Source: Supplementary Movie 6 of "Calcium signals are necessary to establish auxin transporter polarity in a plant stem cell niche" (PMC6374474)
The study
The authors image living Arabidopsis inflorescence shoot apical meristems (SAMs), using chemical treatments and mechanical perturbation, to study cytoplasmic calcium, the auxin transporter PIN1 and microtubules.

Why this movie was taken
It belongs to the description of calcium signals in SAMs that are not deliberately stimulated. A SAM expressing R-GECO1, a fluorescent reporter of cytoplasmic calcium (brighter when calcium rises), is filmed during treatment with BAPTA, an extracellular calcium chelator. The text gives 0.2 mM by immersion; the movie's description file says 0.2 M, probably a misprint. The SAM is probably dissected from the plant, but this is not stated for this movie. Single panel, 2D confocal time lapse, colour-coded for signal; no colour key is given. The printed clock (h:min:s) runs from 00:00:00 to 00:59:50. A scale bar is drawn, but its length is not stated. No structures are labelled in the frames.

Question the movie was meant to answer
What does the calcium reporter signal in the SAM do over about an hour in BAPTA, without deliberate stimulation?

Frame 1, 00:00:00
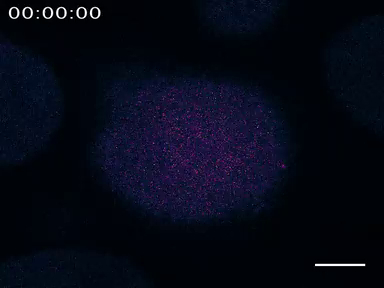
The meristem's cells show an even R-GECO1 signal, with no wave or group of cells caught in a calcium transient. The central dome is the shoot apical meristem, whose stem cells renew themselves at the summit while its flanks produce flowers; the separate rounded outlines around it are probably young flower buds. In plant cells generally, transporters hold resting cytoplasmic calcium near 100–200 nM against a steep inward gradient from the wall space, and opening channels, including mechanosensitive ones, lets calcium in (PMC11894410). BAPTA binds calcium outside the cells, so it tests how far spontaneous signals depend on entry from the wall space, although internal stores could still release calcium.

The grainy speckle across the dome is mostly detector noise, so individual cells cannot be resolved. The dome reads well above its rim and the buds, which may reflect focal depth, reporter expression or higher resting calcium; a single-colour reporter cannot say which, so the absolute calcium level is unknown. One small bright spot on the dome's flank could be a cell with raised calcium or a fluorescent particle; whether it fades or persists will help to separate these. With no pre-treatment frame, this quiet state cannot yet be credited to BAPTA.

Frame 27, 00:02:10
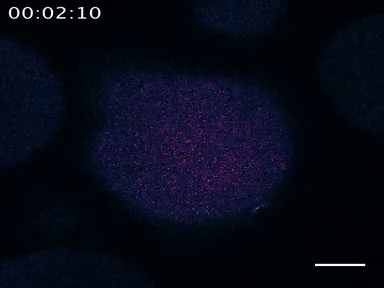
The meristem's cells are keeping cytoplasmic calcium steady: over just over two minutes R-GECO1 is unchanged at the dome's centre, with no wave and no group of cells brightening together. Influx and removal therefore appear balanced at this sensitivity. An untreated meristem filmed with this reporter in the same study (Supplementary Movie 1) shows flashes several-fold above rest in spots about the size of one or a few cells; rises that strong would stand out here, and only weaker ones could be lost in the noise.

The bright spot on the dome's flank lasts in one place through about 01:40 and is weaker by 02:10, while a second, streak-like one on the lower rim, faint at first, becomes clear by about 02:00. Fading would suit a calcium transient being cleared by pumps. However, the cut outlines of the dome and the neighbouring buds widen slightly together, too fast for growth, so the tissue has probably shifted and the optical section now passes a little deeper. Small fixed bright objects, such as debris or damaged cells, could then leave and enter focus, so neither spot is secure evidence of signalling. The quiet state still cannot be credited to BAPTA.

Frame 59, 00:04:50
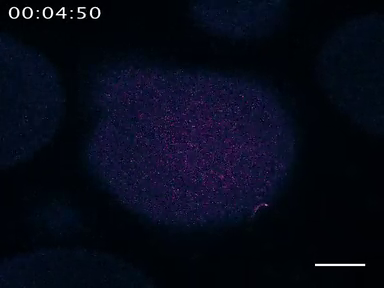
The meristem's cells still show no calcium transient nearly five minutes in: no wave crosses the dome and no patch of cells brightens. R-GECO1 falls only 1–2% at the dome's centre from 02:10, while the flanks read slightly stronger. A small fall in resting calcium as BAPTA strips the walls could dim the centre, but bleaching or a change in focal depth could do the same, and the opposite change on the flanks favours some effect of depth.

A depth change is supported, because the dome's outline gains a shoulder set off by a shallow notch on one flank, and a small faint outline emerges among the buds. The shoulder is probably a young flower primordium and the notch its boundary with the meristem, revealed by a deeper section rather than grown in minutes.

The streak on the rim has persisted for about three minutes and sharpened into a thin curved line. That shape and persistence suit debris or the edge of a damaged cell better than a calcium transient filling a cell's cytoplasm. The fading flank spot is lost by about 03:30, its cause still unresolved.

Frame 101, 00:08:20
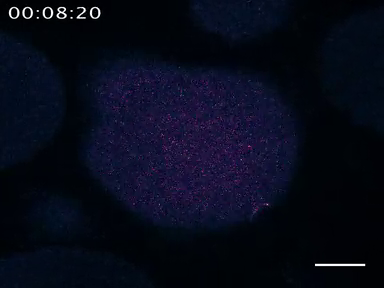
The meristem's cells remain without a calcium transient through 08:20, and no R-GECO1 wave spreads across the dome. At one image about every 10 s, a strong wave lasting tens of seconds would be caught, so none appearing means no large coordinated channel opening occurred in this optical section. Waves in the untreated meristem of Supplementary Movie 1 last minutes and more than double the dome's signal, so one like those would be obvious. Weak single-cell transients could still be missed.

The probable primordium on the dome's shoulder reads stronger than at 04:50, but the gain builds slowly while the dome's cut outline widens, with no step at any one time and no advancing front. A deeper cut through a low-lying organ explains that better than a local calcium rise. The neighbouring buds keep about the same signal.

The curved line on the rim has now lasted more than six minutes in one place, strengthening the case for debris or a damaged cell's edge over a transient being cleared by pumps.

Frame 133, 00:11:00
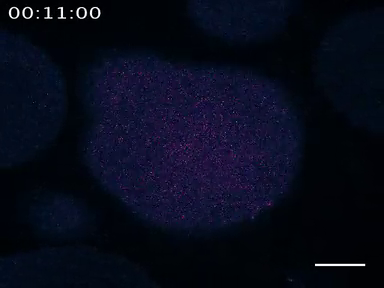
The meristem's cells are still keeping cytoplasmic calcium free of transients at eleven minutes: R-GECO1 shows no wave or group of cells brightening together. Speckle over the dome's centre shifts from image to image without an advancing front, so it gives no evidence of calcium release passing between cells. The probable primordium's signal goes on creeping up as the section widens but does not jump or spread into the dome, again favouring depth over a local calcium rise. The centre meanwhile reads about 3–4% below the start, a slow fall that bleaching or a small drop in resting calcium could give.

The line on the rim holds its place through 10:40, then is reduced to a few separate points by 11:00. After more than eight minutes, this is more likely an object leaving focus than a transient being cleared. Continued slow focal drift fits, since the dome is cut wider, the small bud is clearer and a faint speck appears outside the dome.

This lasting quiet is compatible with BAPTA limiting calcium entry, but also with a meristem that would have been silent anyway.

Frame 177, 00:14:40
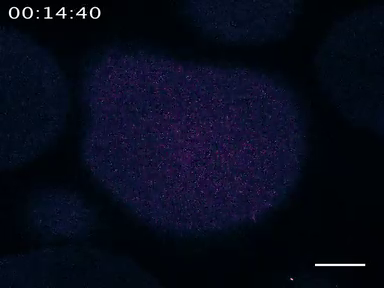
The meristem's cells show no calcium wave and no group of cells rising together through 14:40. R-GECO1 looks slightly crisper near the dome's centre at 12:20 and 13:20, but the average signal there does not change, so this is flicker rather than calcium release. Beneath the flicker, the centre has been dimming slowly and is about 6% below its starting level. BAPTA gradually lowering resting calcium could do this, but so could bleaching of the reporter or the deepening section.

The probable primordium now merges more smoothly with the dome, its boundary notch on one side nearly gone. A deeper section, passing below the crease where the two share tissue, explains this better than a few minutes of growth. The speck outside the dome sharpens from 12:20 and stays fixed for over two minutes, more like debris or a damaged cell coming into focus than a transient. The rim line's last points fade, leaving a small streak further along the rim, also consistent with drift.

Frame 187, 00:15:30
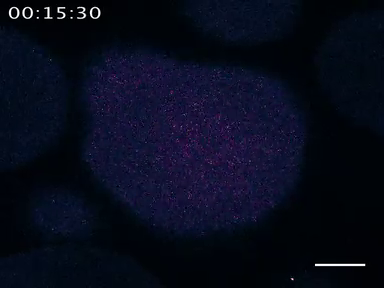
The meristem's cells show no visible change in calcium state over these 50 seconds: R-GECO1 stays dim, no front crosses the dome, and neither the probable primordium nor the buds brighten.

The dome's centre is faintly stronger than its flanks in each image, although its individual grains reshuffle every time. I called the central gains at 12:20 and 13:20 flicker. The grain is still noise, but a weak, broad central excess may underlie it. Because it neither spreads nor is cleared over tens of seconds, it looks like a standing difference rather than a transient. Slightly higher resting calcium, more reporter in those cells or better light collection there could each produce it, and a single-colour intensity reporter cannot tell these apart.

The dome's outline is nearly unchanged, so focal drift is small here and is unlikely to be hiding a large signal. The fixed speck outside the dome persists, again unlike a transient.

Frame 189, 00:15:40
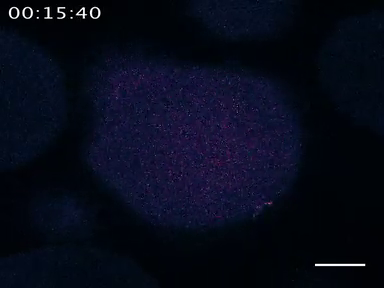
The meristem's cells show no calcium event in this 10 s step; what changes is which layer of tissue is being sampled. The dome, the probable primordium and the neighbouring buds are all cut narrower at once, and the notch between dome and primordium becomes clearer again. Tissue cannot shrink and regrow a boundary this fast, so the section has probably jumped back toward the surface, perhaps by refocusing.

The jump also tests the earlier bright objects. The speck outside the dome vanishes just as a streak reappears on the lower rim, supporting fixed objects at different depths over calcium transients.

R-GECO1 falls over the probable primordium, but its edge retreats too, so lower calcium need not be involved. The weak central excess stays in nearly the same part of the dome and changes by only about 2%, no more than its flicker. No front accompanies the shift.

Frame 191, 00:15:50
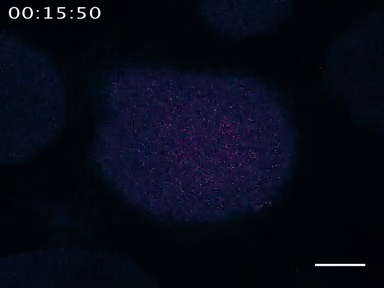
The meristem's cells still show no calcium wave, and the optical section is continuing toward the surface. The dome and neighbouring buds are cut narrower again, and the small bud beside the dome almost drops out. The probable primordium retreats most on the dome's flank, as expected if it sits lower than the meristem's summit. Real shrinkage of all these organs in 10 s is implausible, so the shift at 15:40 was not a single jump but part of a movement lasting at least two images.

R-GECO1 does not rise anywhere in the dome. The centre reads about 2% lower than 10 s before, and although some grains cluster on the side away from the primordium, that side as a whole is no stronger. If the slow dimming of the preceding minutes had come only from the section sinking deeper, returning toward the surface should have begun to restore the signal, and it does not. Bleaching or a small fall in resting calcium therefore become likelier causes. The rim streak breaks into faint points, again following depth rather than calcium clearance.

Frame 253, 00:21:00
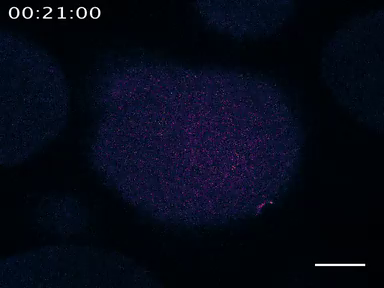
The meristem's cells show no calcium wave and no group rise in R-GECO1 through 21:00. The weak central excess keeps its general place while its grains wander from image to image, as noise would. The crisper speckle at 21:00 is no exception, since the grain sharpens across the dome and buds alike while the average signal hardly moves.

The dome and buds are cut gradually wider and the small bud beside the dome returns, so the section is again drifting deeper after its jump toward the surface. The curved rim line also returns and sharpens where it lay at 04:50. That recurrence strongly suggests a fixed object, although a damaged cell with lastingly high calcium remains possible.

R-GECO1 at the dome's centre goes on dimming slowly, by about 2% since 15:50 and nearly 10% since the start. Because the jump toward the surface did not restore it, depth alone is a poor explanation. The reporter may be bleaching, or resting calcium may be settling lower in BAPTA; one colour cannot separate these.

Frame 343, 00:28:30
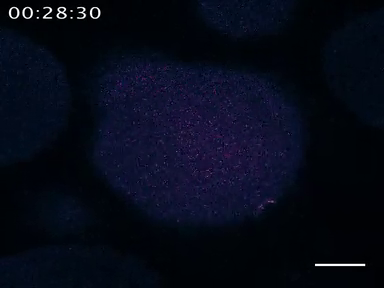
The meristem's cells are still free of calcium waves nearly half an hour into the recording, with no group rise in R-GECO1 in any of the 10 s images. The crisp speckle toward the lower rim at 21:00 has gone by 22:20. A weaker patch there at 23:30 has dispersed by 24:40; neither raises the average signal of that region beyond its usual flicker, so neither shows calcium passing from cell to cell.

The dome's centre is slightly dimmer at 28:30, continuing the same slow fall, now nearly 12% from the start. Bleaching or a gradual drop in resting calcium could each do this, while the smoother grain is a compression effect. The probable primordium is cut slightly wider, consistent with slow inward drift. The rim line stays in place for over seven minutes and lies in two pieces at 28:30, which fits a fixed object near the edge of focus rather than a transient.

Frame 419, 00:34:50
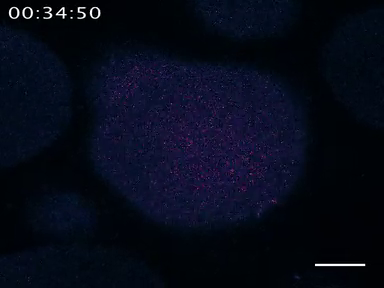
The meristem's cells show no R-GECO1 wave and no group rise through 34:50. The slow dimming continues: the dome's centre is about 2% below its 28:00 level and 13% below the start. It is gradual and featureless, as expected from bleaching or from resting calcium settling slowly, and unlike a transient being cleared.

At 34:50 the speckle looks stronger on the dome's lower flank, roughly where it was crisp at 21:00, and also over the probable primordium. The average signal is unchanged on the flank and within its usual flicker over the primordium, and no front links the two patches. What has changed is the coarseness of the grain, so this is not evidence of a calcium rise.

The small bud beside the dome is cut wider and a speck appears outside the dome, both consistent with continued inward drift. The rim line persists to 33:40 and only weakens by 34:50, again unlike a brief transient.

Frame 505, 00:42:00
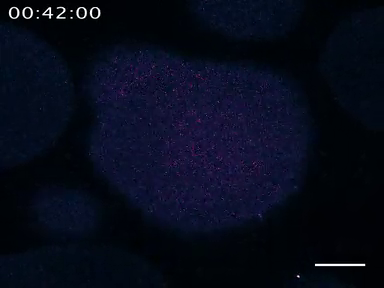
The meristem's cells are still free of calcium waves at 42:00, and the crisp speckle seen on the dome's lower flank at 34:50 has led to nothing. It is largely dispersed by 36:00 and neither spreads nor returns at similar strength, so noise explains it better than calcium entering or leaving stores. The probable primordium's speckle weakens and recovers between images without a front, and its average signal stays within the usual flicker, including at 42:00.

The dome and primordium are cut slightly wider, their boundary notch shows more clearly on one side, and the edge of another organ, probably a bud, emerges beyond the dome, all consistent with continued inward drift. The bright speck beside that edge sharpens from about 37:20 and then stays put for over four minutes, which suits debris or a damaged cell better than a transient.

R-GECO1 at the dome's centre is now about 14–15% below its starting level on this colour-coded scale, and the fall is slowing. A gradual approach to a lower resting calcium in BAPTA would look like this, and so would bleaching.

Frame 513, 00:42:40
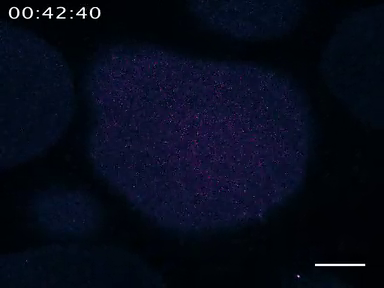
The meristem's cells show no visible change in calcium state over these 40 seconds: no R-GECO1 front crosses the dome or enters the probable primordium or the buds. Grains over the primordium are prominent at 42:00 and even out by 42:40, while grains elsewhere in the dome reshuffle without order. The primordium's average signal moves no more than its usual flicker, so noise is a better reading than a brief calcium rise being cleared by pumps.

The dome's outline barely moves, so with one image every 10 s a strong wave lasting tens of seconds would not have been missed in this section. The bright speck near the emerging organ and the faint points on the lower rim hold their places, again unlike transients. This quiet fits little calcium entry in BAPTA, but equally a meristem that is simply not signalling.

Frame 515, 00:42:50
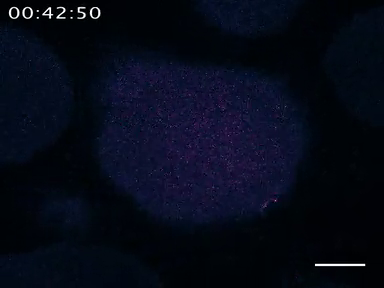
The meristem's cells show no calcium wave in this 10 s step; the optical section has jumped back toward the surface, as it did at 15:40. The dome, the probable primordium and the neighbouring buds are all cut narrower together, and the primordium's edge retreats most, as expected if it sits below the meristem's summit. The organ emerging beyond the dome nearly drops out. Tissue could not shrink this much in 10 s, so refocusing or a sudden shift of the sample is more likely.

A streak appears on the lower rim just as the speck beside the emerging organ vanishes, repeating the exchange at 15:40. A sudden calcium rise in a rim cell could also look like this, but the link with depth on both occasions favours fixed debris or a damaged cell's edge. R-GECO1 at the dome's centre is unchanged by the jump, which argues against any calcium release and against depth as the main cause of the slow dimming so far.

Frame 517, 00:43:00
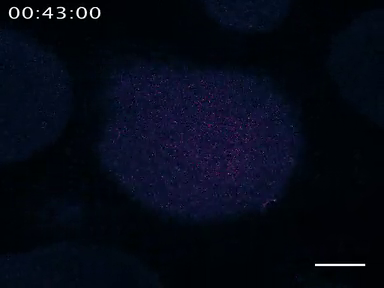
The meristem's cells show no calcium wave in this step either, and the section is still moving toward the surface, so the shift at 42:50 was not one jump but spans at least two images, as at 15:40 to 15:50. The dome and the buds are cut narrower again, the small bud beside the dome nearly drops out, and the probable primordium's edge retreats further.

R-GECO1 grains stand out a little near the dome's centre, on the side away from the primordium, but the average signal there is the same as 10 s earlier, so no calcium rise is shown. The rim streak weakens.

The slow inward drift between the two shifts might partly reflect the living stem elongating or swelling and lifting the meristem toward the objective, though settling of the sample or stage drift would look the same.

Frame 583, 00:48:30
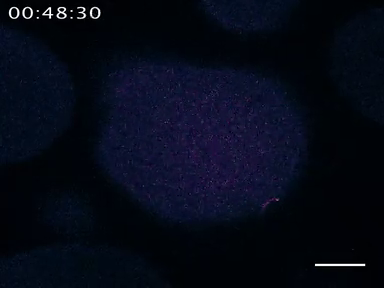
The meristem's cells still show no calcium signal at 48:30. R-GECO1's central excess stays diffuse through 44:50. Speckle is crisper over much of the dome at 45:40, then softens by 46:40 and is smoother still at 48:30. The grain sharpens and softens like this about every 90 s while the average signal stays put, so it comes from video compression and noise rather than calcium entry followed by pumping.

The slow dimming of the first 43 minutes has now levelled off: R-GECO1 at the dome's centre holds a flat value from 43:00 to 48:30. A resting level reached in BAPTA would plateau, but so might bleaching, or a reporter already near its floor.

The rim line sharpens into the same thin curve seen near 04:50 and 21:00, while the small bud returns and the dome and buds are cut wider. A third appearance with returning depth makes a fixed object, or a damaged cell's edge, much likelier than repeated transients. The inward drift has resumed after this reset as it did after the first, which would fit stem elongation or sample and stage drift equally well.

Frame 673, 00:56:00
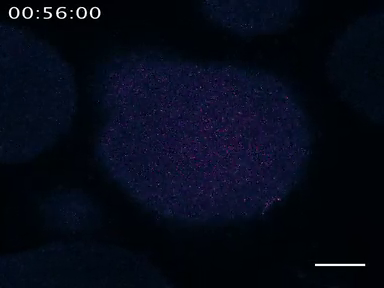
The meristem's cells show no R-GECO1 wave through 56:00 and no cell group that brightens. Speckle near the dome's centre is crisper at 51:00 and 52:20, softens at 53:30 and 54:40, and partly returns at 56:00. Repeated calcium release could come and go, but the average signal stays within about 2% of its level throughout, with no front, so these are changes in grain and compression.

Nearly an hour in BAPTA has not driven the tissue into a broad, lasting calcium rise, as extensive membrane damage might, although dying cells could also lose reporter. The centre's signal remains flat since about 43:00, so transporters probably still hold resting calcium steady.

The rim line lasts the whole interval and is thinner and patchier by 56:00 as the dome is cut slightly wider and the primordium's notch clears, again fitting a fixed object under slow inward drift.

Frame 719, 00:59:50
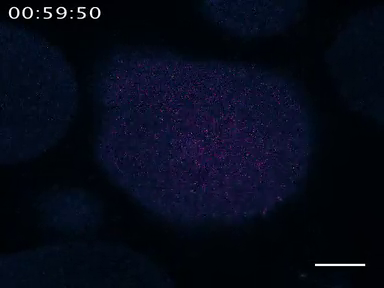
The meristem's cells end the recording as they spent it, without an R-GECO1 wave or a group of cells rising. Speckle is smooth through 59:10, then crisper at 59:50 over the dome's centre and the flank toward the primordium. The average signal gains only about 1–2% at the centre and none on that flank, so noise or compression is likelier than a late calcium rise, though the movie stops there.

The rim line is a clean thin curve again at 57:20 and only two points by 59:50. Meanwhile the speck outside the dome returns and the primordium's notch smooths, as under the inward drift before 15:40, again suggesting fixed objects at different depths.

Over the hour, the absence of waves fits BAPTA blocking calcium entry from the walls while transporters hold resting calcium down. In the same study's untreated meristem (Supplementary Movie 1), two waves cross the dome within the first 50 minutes, so an hour of silence is unlike that one. They are different plants, however, so this movie alone cannot exclude a naturally silent meristem or a weakly responding reporter. The centre also ends about 16% dimmer than it began, by bleaching or a modest fall in resting calcium; R-GECO1 binds calcium only half-maximally at roughly 0.5–1.1 µM (PMC7794825), so it reports small changes near rest poorly.

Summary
The meristem's cells showed no calcium wave and no group transient from 00:00:00 to 00:59:50. R-GECO1 had no travelling front and no cell group that brightened, in any of the 10 s images. Local changes in speckle (21:00, 34:50, 42:00, 59:50) were changes in grain, with almost no change in average signal. With BAPTA binding wall calcium, little entry is expected, and transporters probably held the resting level, although a single-colour reporter does not give its absolute value.

One slow change did occur: the dome centre's signal fell about 16%, steadily over the first 43 minutes, then levelled off. Neither jump of the section toward the surface restored it, so depth is not the main cause; bleaching or a gradual fall in resting calcium could be.

The main sudden changes came from sampling depth. The section drifted inward, cutting the dome and buds wider and joining a probable flower primordium to the dome by 14:40. It jumped toward the surface at 15:40–15:50 and 42:50–43:00, then drifted inward again. A curved line on the lower rim and a speck outside the dome came and went with depth, so they are probably fixed objects rather than calcium transients.

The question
Over an hour in BAPTA, R-GECO1 shows no wave and no local flash; 00:00:00, 14:40, 21:00, 42:50 and 59:50 represent this. Outside the two depth jumps, cell-scale patches inside the dome never rose more than about 20% above their own baseline. In the study's untreated meristem (Supplementary Movie 1), the same check finds two waves lasting about 5–8 minutes, in which the dome's signal more than doubles, and small flashes several-fold above rest.

The contrast fits BAPTA blocking calcium entry. It does not prove it, because these are different plants, display settings may differ, there is no pre-treatment recording of this meristem, and no later test that its reporter still responds. Weak single-cell signals remain hidden by noise.

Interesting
1. The dome's centre dims steadily for 43 minutes and then holds, and the dome begins well brighter than the buds. The meristem of the study's lanthanum movie (Supplementary Movie 5) also starts bright and dims over an hour. Both may start with calcium raised by dissection or handling, which settles once entry is blocked. Confidence is low, since bleaching would look similar. A ratiometric reporter, a calcium-insensitive red protein imaged identically, and calcium add-back would test this.

2. The section drifts inward, then resumes after both resets. The stem may be elongating or swelling, lifting the meristem toward the objective, and the resets may be refocusing. The untreated movie also has sudden changes in the section, so resetting is not peculiar to BAPTA. Confidence is low, since sample settling or stage drift would look alike. Z-stacks with fixed beads and a membrane marker, with and without BAPTA, would test this.

3. The rim line recurs near 04:50, 21:00 and 42:50–57:20. It and the outside speck move sideways with the dome by about 6% of its width over the hour, suggesting attachment to the tissue. The line could be a damaged cell's edge, perhaps from dissection, or stuck debris. I am fairly sure it is fixed, but unsure what it is. Propidium iodide and a reporter-free control would help.

